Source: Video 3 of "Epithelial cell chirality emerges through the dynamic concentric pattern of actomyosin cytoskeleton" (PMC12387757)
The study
The authors culture singly isolated Caco-2 cells, a human epithelial line from a colorectal adenocarcinoma, on collagen-coated glass. They film the cells live, perturb the cytoskeleton with inhibitors and siRNA, and compare what they see with a physical model.

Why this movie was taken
It is part of the basic description of the cytoskeleton in untreated cells. The cell expresses Lifeact-RFP (red, labels F-actin) and, by transient transfection, EMTB-3XGFP (green, the microtubule-binding domain of ensconsin, labels microtubules). Left panel: both channels merged; middle: F-actin alone; right: microtubules alone. The yellow line with a dot at each end is drawn on by the authors; the caption does not explain it, but in a related figure the ends of such a line mark tracked landmarks of the nucleus. Live imaging was by spinning disk confocal, shown as maximum projections of a few z-planes; the methods give one stack every 15 min, but the interval for this movie is not confirmed. The printed clock runs from 0 to 300 min. Scale bar 20 µm.

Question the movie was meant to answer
How are F-actin and microtubules arranged in a single isolated cell, and does their arrangement or position change over several hours?

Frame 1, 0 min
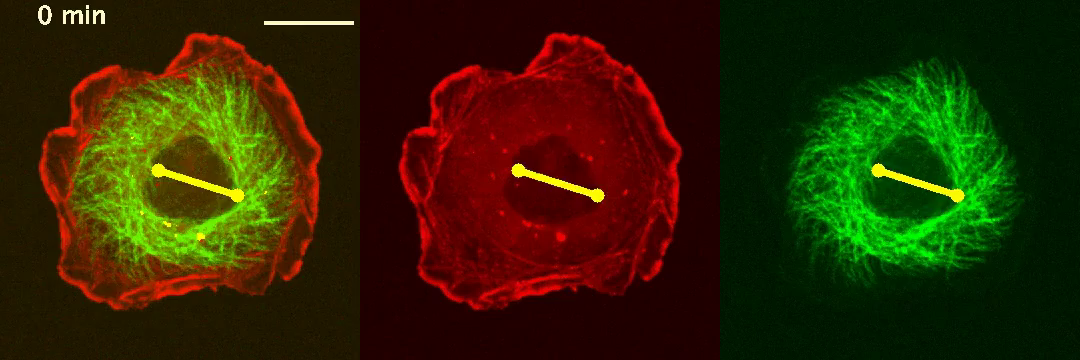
This is a single Caco-2 cell with no neighbours, so its shape and internal order must come from its own cytoskeleton and its grip on collagen. Actin polymerises beneath the membrane to push the edge out, while myosin II generally pulls filaments inward and bundles them. Microtubules are stiffer, polar tracks that organise transport and help place the nucleus; in epithelial cells many are not anchored at the centrosome. The experiment asks whether these two networks and the nucleus hold their positions over five hours; the drawn line probably marks nuclear landmarks, giving a reference for orientation.

The cell is now well spread, about 60 µm across, without one dominant front. Lifeact concentrates in a scalloped rim of probable lamellipodia and ruffles around most of the margin, with thin bundles curving along the periphery inside it and no thick stress fibres crossing the centre. EMTB labels a dense microtubule ring around the dark nucleus, with a thick bundle grazing one nuclear side. Most microtubules stop short of the rim, perhaps held back by inward actin flow. Many lie obliquely to the radius, giving the array a swirled look. That suggests a chiral arrangement, but one frame cannot show whether anything is turning.

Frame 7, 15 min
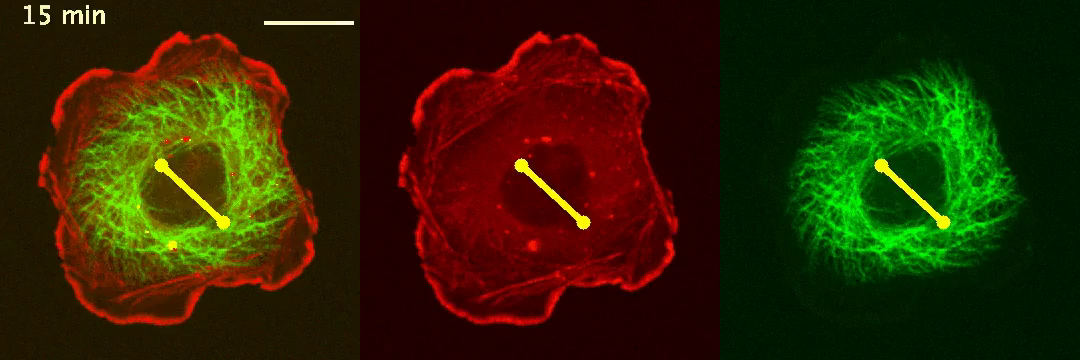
The nucleus has begun to turn within the cell. The line joining its probable landmarks swings about 25° clockwise as displayed, and the angular nuclear outline turns the same way. The thick microtubule bundle along the nucleus also shifts from oblique to nearly level. A large Lifeact spot beside the nucleus, if it is the same one, circles it by a similar angle, so some perinuclear cytoplasm probably moves too rather than the nucleus slipping alone.

The margin remodels more locally. One lobe below the nucleus advances about 6 µm and two above it about 4 µm, probably by actin polymerisation, while the flank nearest the microtubules pulls in by about 7 µm. This uneven exchange does not look like the whole cell turning rigidly on the collagen. Bundles inside the rim now run more clearly as oblique chords.

Turning requires a torque, perhaps from skewed actomyosin flow or microtubule motors; this one step cannot separate them, or show whether rotation will persist.

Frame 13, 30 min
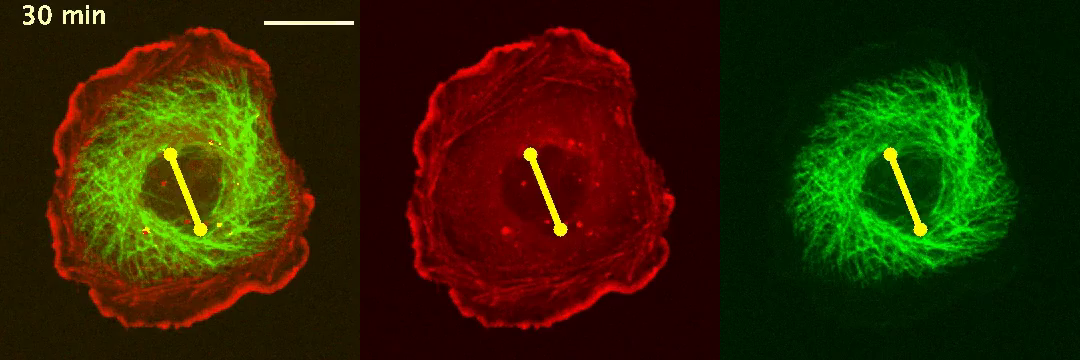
The nucleus keeps turning the same way at nearly the same rate: its landmark line swings another 25° or so clockwise, while its midpoint moves only about 1-2 µm. Two equal steps suggest a sustained torque rather than a passing jostle. Lifeact spots on opposite sides of the nucleus, if correctly matched, both circle clockwise by roughly 30°. This strengthens the idea that the surrounding cytoplasm turns with the nucleus.

The microtubule array keeps its oblique swirl, and its outer filaments become more uniformly tilted. They may be carried along or help drive the motion; their arrangement alone cannot tell.

The margin again follows its own course. Actin-rich protrusions fill the notches between lobes above and below the nucleus by about 5 µm, while one flank stays indented, so the outline becomes smoother though slightly longer than wide. Lifeact bundles below the nucleus now curve more along the circumference. Such bundles, if myosin-rich, could pull tangentially and feed a swirling flow, but myosin is not labelled here.

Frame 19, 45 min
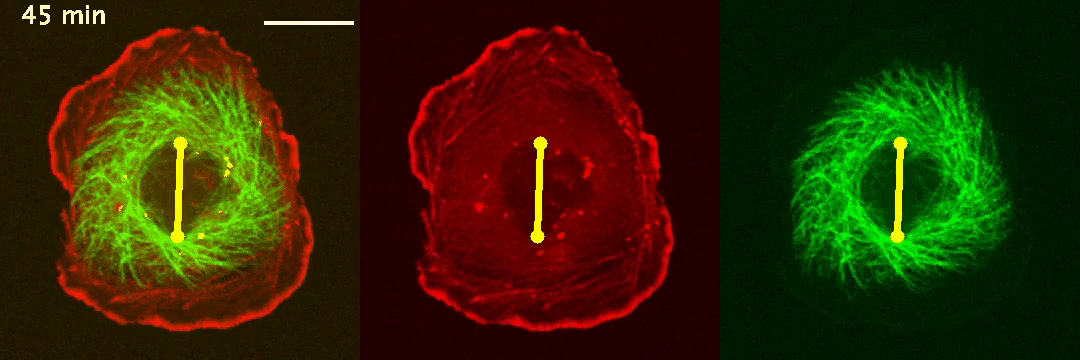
The nucleus makes a third step of nearly the same size, about 24° clockwise, so it has turned roughly 75° in 45 minutes while its midpoint shifts only 1-2 µm per step. Lifeact spots flanking it, if correctly matched, circle by about 28-35°, as expected if the central cytoplasm and nucleus turn together.

The microtubules look straighter and the swirl is clearer. Almost all around the nucleus their outer ends point counterclockwise, trailing the turn. This would fit an array carried by the rotating centre while its tips lag in slower peripheral cytoplasm, but a built-in tilt would look the same.

Lifeact bundles now also run along the flank that was indented, making the peripheral ring of chords more complete, and so a more plausible source of tangential actomyosin stress.

Lamellipodia advance up to about 6 µm into the notch below that flank, while the opposite side pulls in by about 4-5 µm. The cell keeps a smooth outline but lengthens slightly, to about 70 by 59 µm, with no change in the rotation.

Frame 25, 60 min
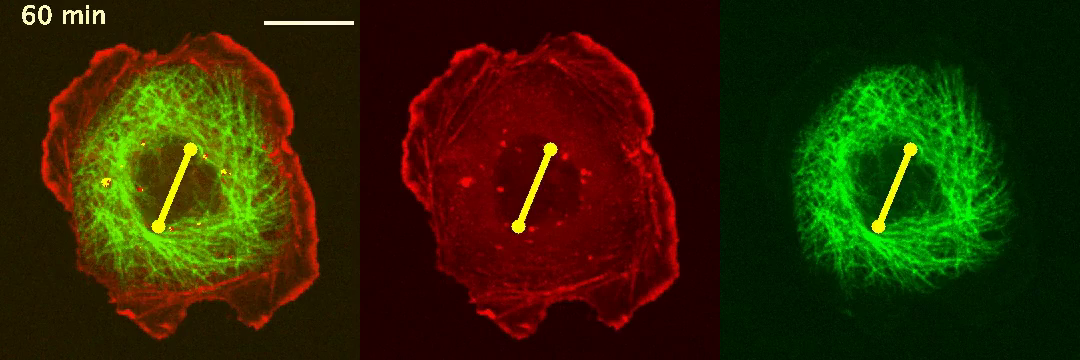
The nucleus keeps turning, with a further clockwise step of about 20° that brings the total to roughly 95° in an hour. Its midpoint shifts only about 1 µm. A Lifeact spot beside the nucleus, if matched correctly, circles by a similar angle. The microtubule bundle that converges at one nuclear pole also stays with that landmark as it moves, which strengthens the idea that the inner microtubule array turns with the nucleus.

Below the nucleus, microtubules still fan counterclockwise from that bundle, but those above now form a more criss-crossed mesh. A uniform swirl is therefore probably not needed at every moment for turning.

The lower margin pulls back by about 5-6 µm, opening a deep notch between two remaining lobes. Lifeact bundles span just inside it, so local loss of adhesion under actomyosin tension is a likely cause. The centre keeps turning despite this retraction, so that stretch of lamellipodium is not essential to the torque.

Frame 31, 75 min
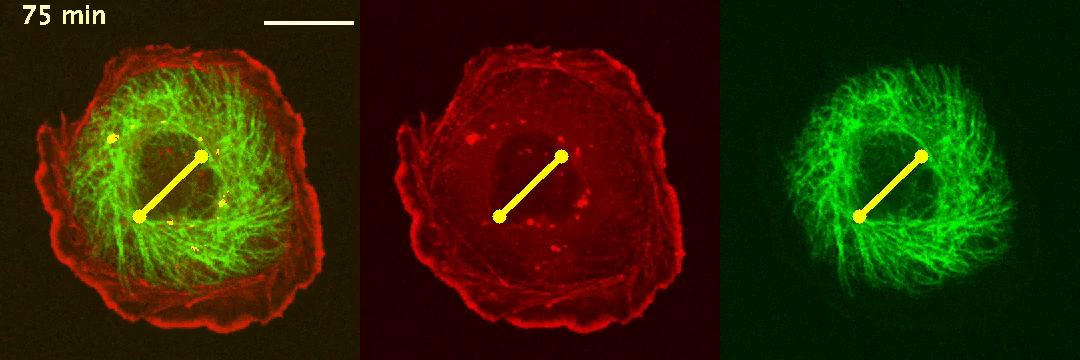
The central cytoplasm may be leading the nucleus rather than just following it. The nucleus turns another 24° or so clockwise, about 120° in all, with its midpoint moving only about 1 µm. Two large Lifeact spots on opposite sides of it, if matched correctly, circle by about 35°. Similar excesses at some earlier steps hint that the torque arises outside the nucleus, which is dragged along with some slip, although spots could also move along tracks.

The microtubules recover a more even swirl, including above the nucleus, so the criss-crossed mesh was temporary. The tight bundle at the lower nuclear pole splays into straighter fascicles, a few reaching the actin-rich zone.

Lamellipodia refill the lower notch, advancing about 5 µm, and spread along the neighbouring flank, while the upper flank opposite retracts and leaves spiky remnants, probably still attached to collagen. The edge thus renews itself locally, while rotation continues almost unchanged.

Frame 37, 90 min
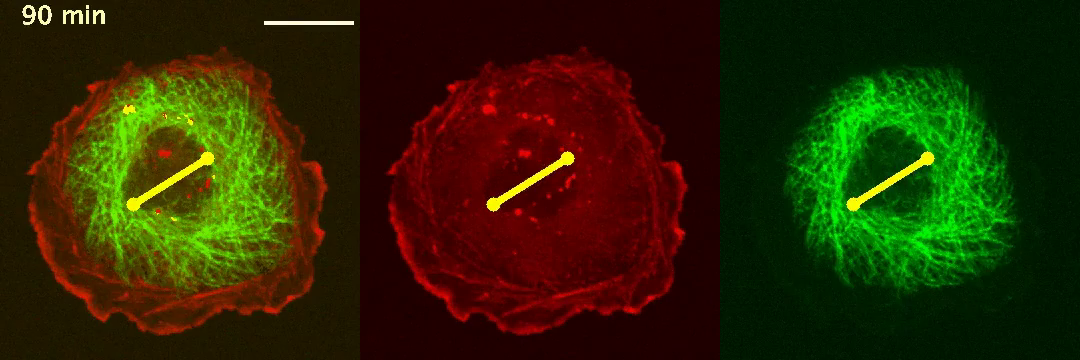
Nuclear rotation slows for the first time. The landmark line turns only about 12° clockwise, half the earlier step, for roughly 130° in all, and its midpoint shifts about 1 µm. The large Lifeact spot above the nucleus, if matched correctly, circles by about 20°, so the cytoplasm may still lead a nucleus that is slipping more. That spot also moves slightly outward, however, so transport along tracks could add to its motion, and the spot on the opposite side can no longer be matched confidently.

The microtubules lose some of their straight, splayed order. Those beside and below the nucleus become shorter-looking and more criss-crossed. This may weaken their coupling to the nucleus or simply reflect weaker flow; the coincidence cannot say which.

The upper flank retracts by 2-4 µm and loses its bright Lifeact edge, while lamellipodia extend a similar distance on the lower opposite flank. Circumferential bundles persist there, so the drive has probably weakened or become uneven rather than stopped.

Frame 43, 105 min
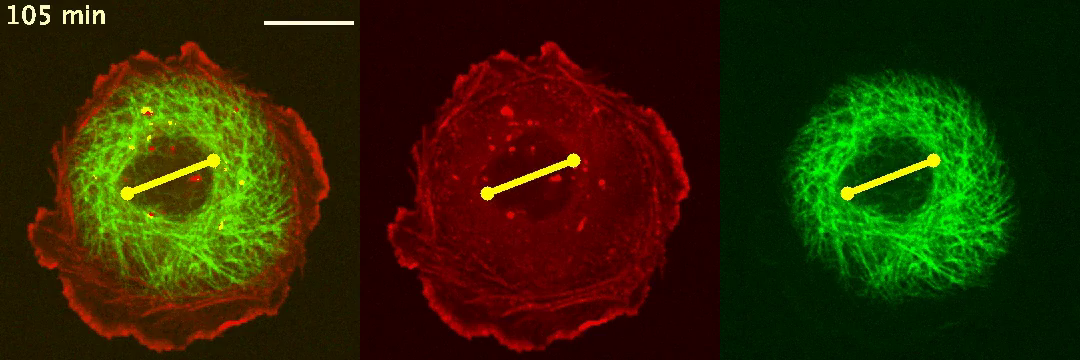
The slower rotation persists, so the drop in speed was more than a brief stumble. The landmark line turns only about 11° clockwise, roughly 140° in all, with its midpoint shifting about 1 µm. The large Lifeact spot above the nucleus, if correctly matched, also circles by about 10° while drifting inward. The nucleus and nearby cytoplasm therefore probably move together here, which weakens my earlier idea of increasing nuclear slip.

The microtubules spread more evenly around the nucleus but do not regain a common tilt. The tight fascicle beside the nucleus loosens, and although outer ends below it still trail counterclockwise, the filaments there are less aligned than 15 minutes ago. Swirl and speed have now weakened together; slower flow may comb the filaments less, or a looser array may pass on less torque.

Circumferential Lifeact bundles remain, with clear arcs above and below the nucleus, so a possible actomyosin drive is still in place. Meanwhile one flank retracts by about 5 µm, leaving a notch above a persistent lobe, while a broad lamellipodium advances about 5 µm along the lower margin and a smaller one about 3 µm on the opposite flank. Reduced tension or more drag could slow the centre; neither is measured here.

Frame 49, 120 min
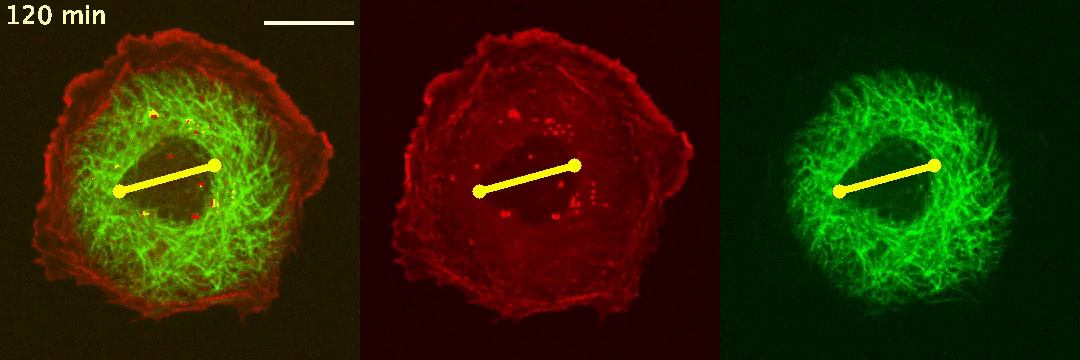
Nuclear rotation slows further. The landmark line turns only about 6° clockwise, roughly 145° in all, while its midpoint shifts about 1 µm. The large Lifeact spot above the nucleus, if correctly matched, circles by about 8°, so the torque on nucleus and nearby cytoplasm is probably fading, or drag on both is rising. The nucleus also becomes more angular, with a point at one landmark, so local pulling may distort it and affect this small angle.

The lower lamellipodium collapses by about 7 µm, back to roughly where circumferential Lifeact bundles lay, leaving spiky remnants. The microtubule array barely retreats and now almost meets the edge there. Its long, trailing fascicles below the nucleus give way to a curled, criss-crossed mesh, which could reflect weaker swirling flow or crowding against the edge.

Meanwhile, lamellipodia advance about 5 µm around the upper margin, reversing the earlier bias. The drive may be weakening because the actin ring is being rebuilt unevenly, but flow is not measured here.

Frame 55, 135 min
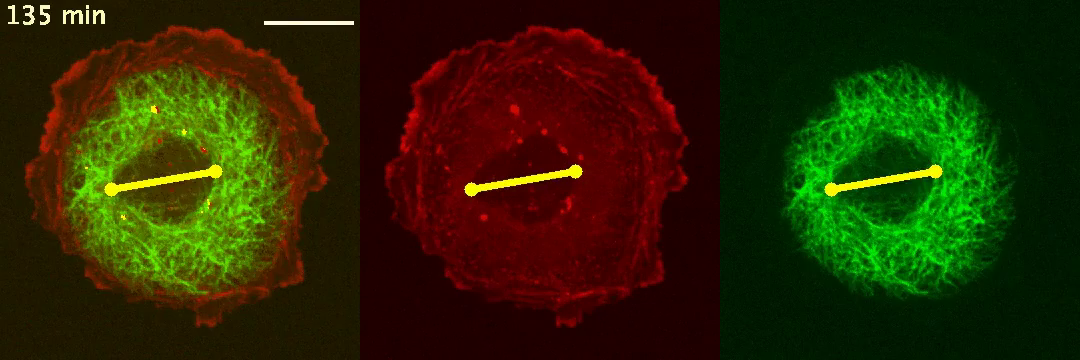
Nuclear rotation has nearly stalled. The landmark line turns only about 5° clockwise, roughly 150° in all, with its midpoint shifting about 1 µm. The large Lifeact spot above the nucleus, if matched correctly, circles by a similar 3-4°. A smaller spot below seems to move farther, so local transport or uneven flow may persist. The nucleus lengthens slightly between its landmarks, so some of the small angle may come from shape change.

Microtubules converge densely at one nuclear pole, but the outer array is now at its least aligned: below the nucleus, filaments radiate and criss-cross with almost no common tilt. Swirl and speed therefore reach a low together. Weak flow may no longer comb the filaments, or a disordered array may transmit less torque; this coincidence cannot say which.

Lifeact chords now frame much of the cell, including a long one inside the lower margin, which weakens my idea that an incomplete ring caused the slowing. New lobes advance about 4-5 µm on both flanks, while the corner between the left-hand lobe and the lower edge retracts by about 7 µm. Reduced myosin activity or greater central drag remains possible.

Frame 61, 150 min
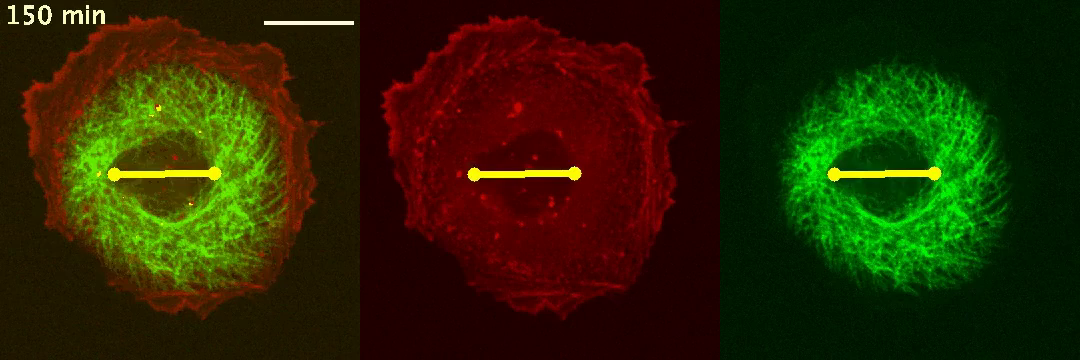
The nucleus does not stay stalled. Its landmark line turns about 9-10° clockwise, nearly twice the last step, for roughly 160° in all, while its midpoint shifts about 1.5 µm. The distance between landmarks shortens by about 1 µm, so shape change may contribute. The large Lifeact spot above the nucleus, if correctly matched, circles only about 4°, unlike a spot leading the turn. Nucleus and cytoplasm are therefore not coupled equally everywhere.

The microtubules reorganise into a rounder, more even ring, with outer ends trailing counterclockwise along both flanks and a thick arc hugging the lower nuclear side. Swirl and speed rise together here, as they fell together before the stall. The tilt may be combed by the turning centre or may help to turn it; the timing does not separate the two.

Long Lifeact chords along the left flank and lower margin break up or shorten, while shorter oblique bundles fill the upper and right rim. Continuous circumferential bundles thus seem unnecessary for turning; tilted ones may supply tangential stress. A lobe advances about 6 µm at the upper left, while the upper-right and lower-right margins retract by about 3 and 6 µm.

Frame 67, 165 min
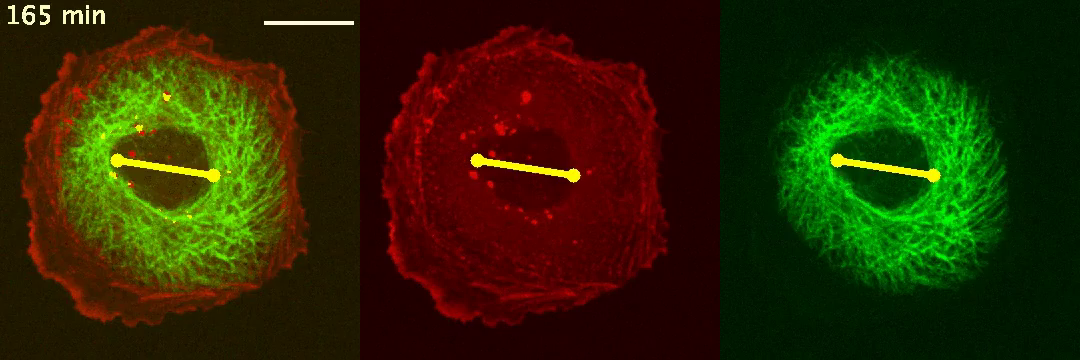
The cell keeps turning its nucleus, so the recovery after the stall is sustained, though at under half the early rate. The landmark line swings another 9-10° clockwise, for roughly 170° in all, while its midpoint shifts about 1.3 µm. The large Lifeact spot above the nucleus, if correctly matched, circles only about 5° and moves slightly outward, so it again lags the nucleus. More Lifeact puncta gather along the nuclear border; they could be actin-coated vesicles, but this is a guess.

The lower-left margin makes one of its largest advances, filling its notch by roughly 8-10 µm, while the upper-left corner retracts 3-4 µm. Microtubules do not follow into the new lamella, so actin polymerisation probably drives this growth. Long Lifeact arcs reform along the left flank and lower margin, yet speed stays the same, which supports the idea that bundle continuity does not set it. On the right, microtubules straighten and trail counterclockwise.

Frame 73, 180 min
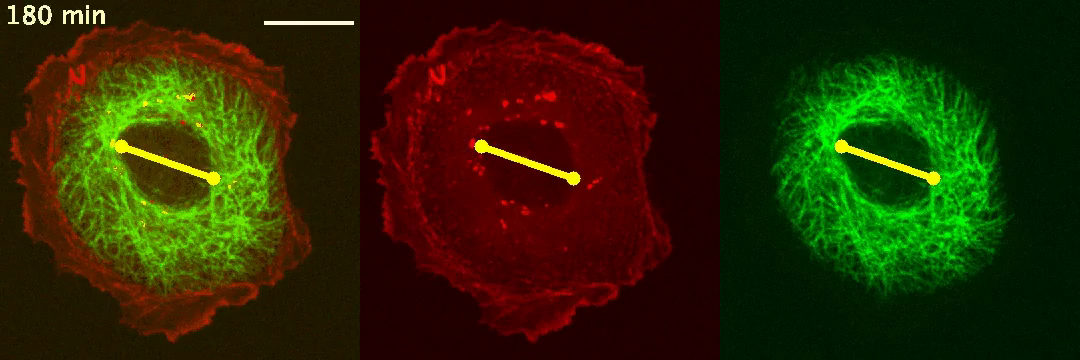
The cell keeps its nucleus turning at a steady, reduced rate, completing roughly half a turn in three hours. The landmark line swings about 10-11° clockwise while its midpoint shifts about 1.3 µm; its length hardly changes, so this is true rotation rather than distortion. The large Lifeact spot above the nucleus, if it is now the elongated cluster there, circles nearly 20°. Its lag over the last two steps was therefore temporary, and independent movement along tracks remains possible.

The lower-left lamella collapses by about 6-8 µm, undoing most of its recent advance, and Lifeact bundles now lie close behind the retracted edge. Contraction with local adhesion loss probably explains this. Microtubules there reach 2-3 µm farther out, in clearer fascicles fanning counterclockwise from a nuclear pole; slower inward actin flow could permit that, but flow is not measured here.

Lobes advance about 5 µm at the upper left and bottom, while the right flank indents. Rotation again tolerates this turnover.

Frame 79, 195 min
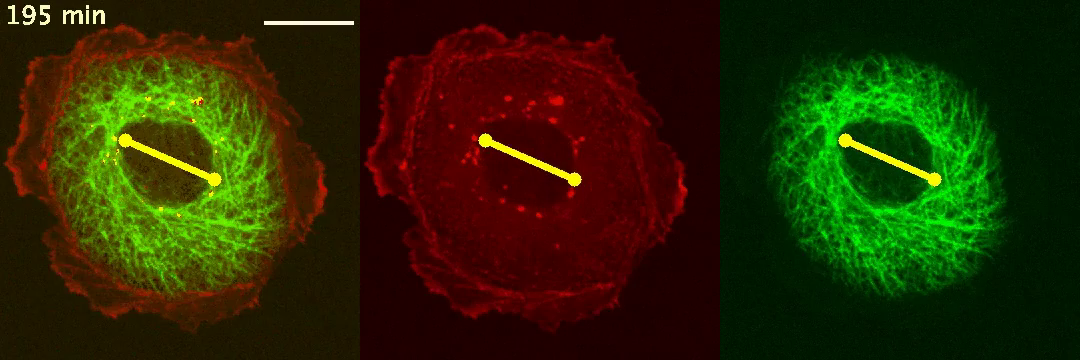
The cell slows its nuclear rotation again, so the recovery lasted only three steps. The landmark line turns just 4-5° clockwise, roughly 185° in all, with its length almost unchanged and its midpoint shifting under 1 µm. The large Lifeact spot above the nucleus, if correctly matched, circles about 8°, so nearby cytoplasm probably slows too.

Both networks keep much of their order despite this. Below the nucleus, microtubules straighten into long, nearly parallel fascicles whose outer ends trail counterclockwise, while those above form a looser mesh. Lifeact arcs now frame most of the cell as a nearly continuous ring. The swirl and speed, which fell and rose together around the stall, therefore part company here, and a complete ring does not keep the centre fast; contractile activity or drag, both unmeasured, may matter more.

A broad lamellipodium with a bright Lifeact edge fills the right-hand indentation, advancing about 8 µm, and microtubules do not follow it. The lower-left margin also spreads, while the flank just above it retracts by about 5-7 µm, leaving a notch down to the Lifeact arc.

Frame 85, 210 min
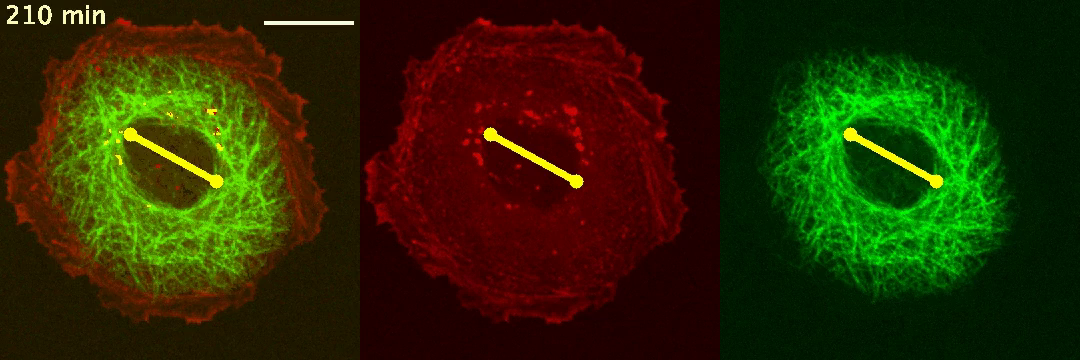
The cell keeps turning its nucleus slowly: the landmark line swings only 5-6° clockwise, roughly 190° in all, with unchanged length and a midpoint shift under 1 µm. The large Lifeact spot above the nucleus, if correctly matched, circles about 13° and moves slightly inward, so cytoplasm may again lead a slipping nucleus, or the spot moves along tracks. More puncta line the nuclear border beside it.

Microtubules lose their long parallel fascicles below the nucleus, where a criss-crossed mesh forms, and now converge just outside the right nuclear pole. Since rotation was already this slow while the array was ordered, this rearrangement did not cause the slowing.

The near-continuous Lifeact ring breaks up on the left and below, while oblique bundles thicken along the upper right and cross the right-hand lamella, which loses its bright edge, probably as protrusion gives way to contraction. Lamellipodia fill the left notch by about 5-6 µm as the upper-left corner retracts by about 5 µm.

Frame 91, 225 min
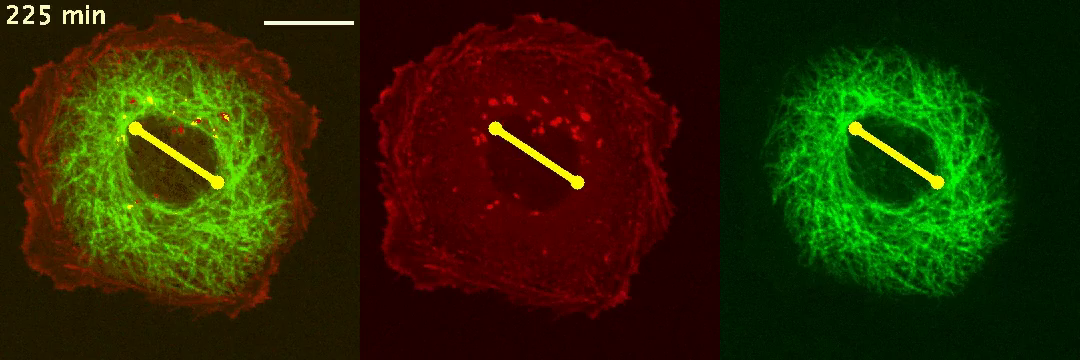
The cell keeps turning its nucleus slowly, a third consecutive small step: the landmark line swings 4-5° clockwise, roughly 195° in all, while its midpoint shifts under 1 µm. The nucleus becomes rounder although the line keeps its length, so part of this angle may be shape change. The large Lifeact spot above the nucleus, if correctly matched, circles about 10°, which supports nearby cytoplasm leading a slipping nucleus; transport along tracks remains possible.

The right-hand lamella retracts by about 3-4 µm, bringing the edge closer to the microtubules. This supports the suggested switch there from protrusion to contraction. Lamellipodia advance about 5-7 µm at the upper left and lower left, while the bottom margin pulls in by about 6 µm.

Long Lifeact bundles reform along the left flank and lower margin without raising speed. Microtubules lose much of their convergence at the right nuclear pole and form a more even mesh with a weaker common tilt, also without a clear change in rotation.

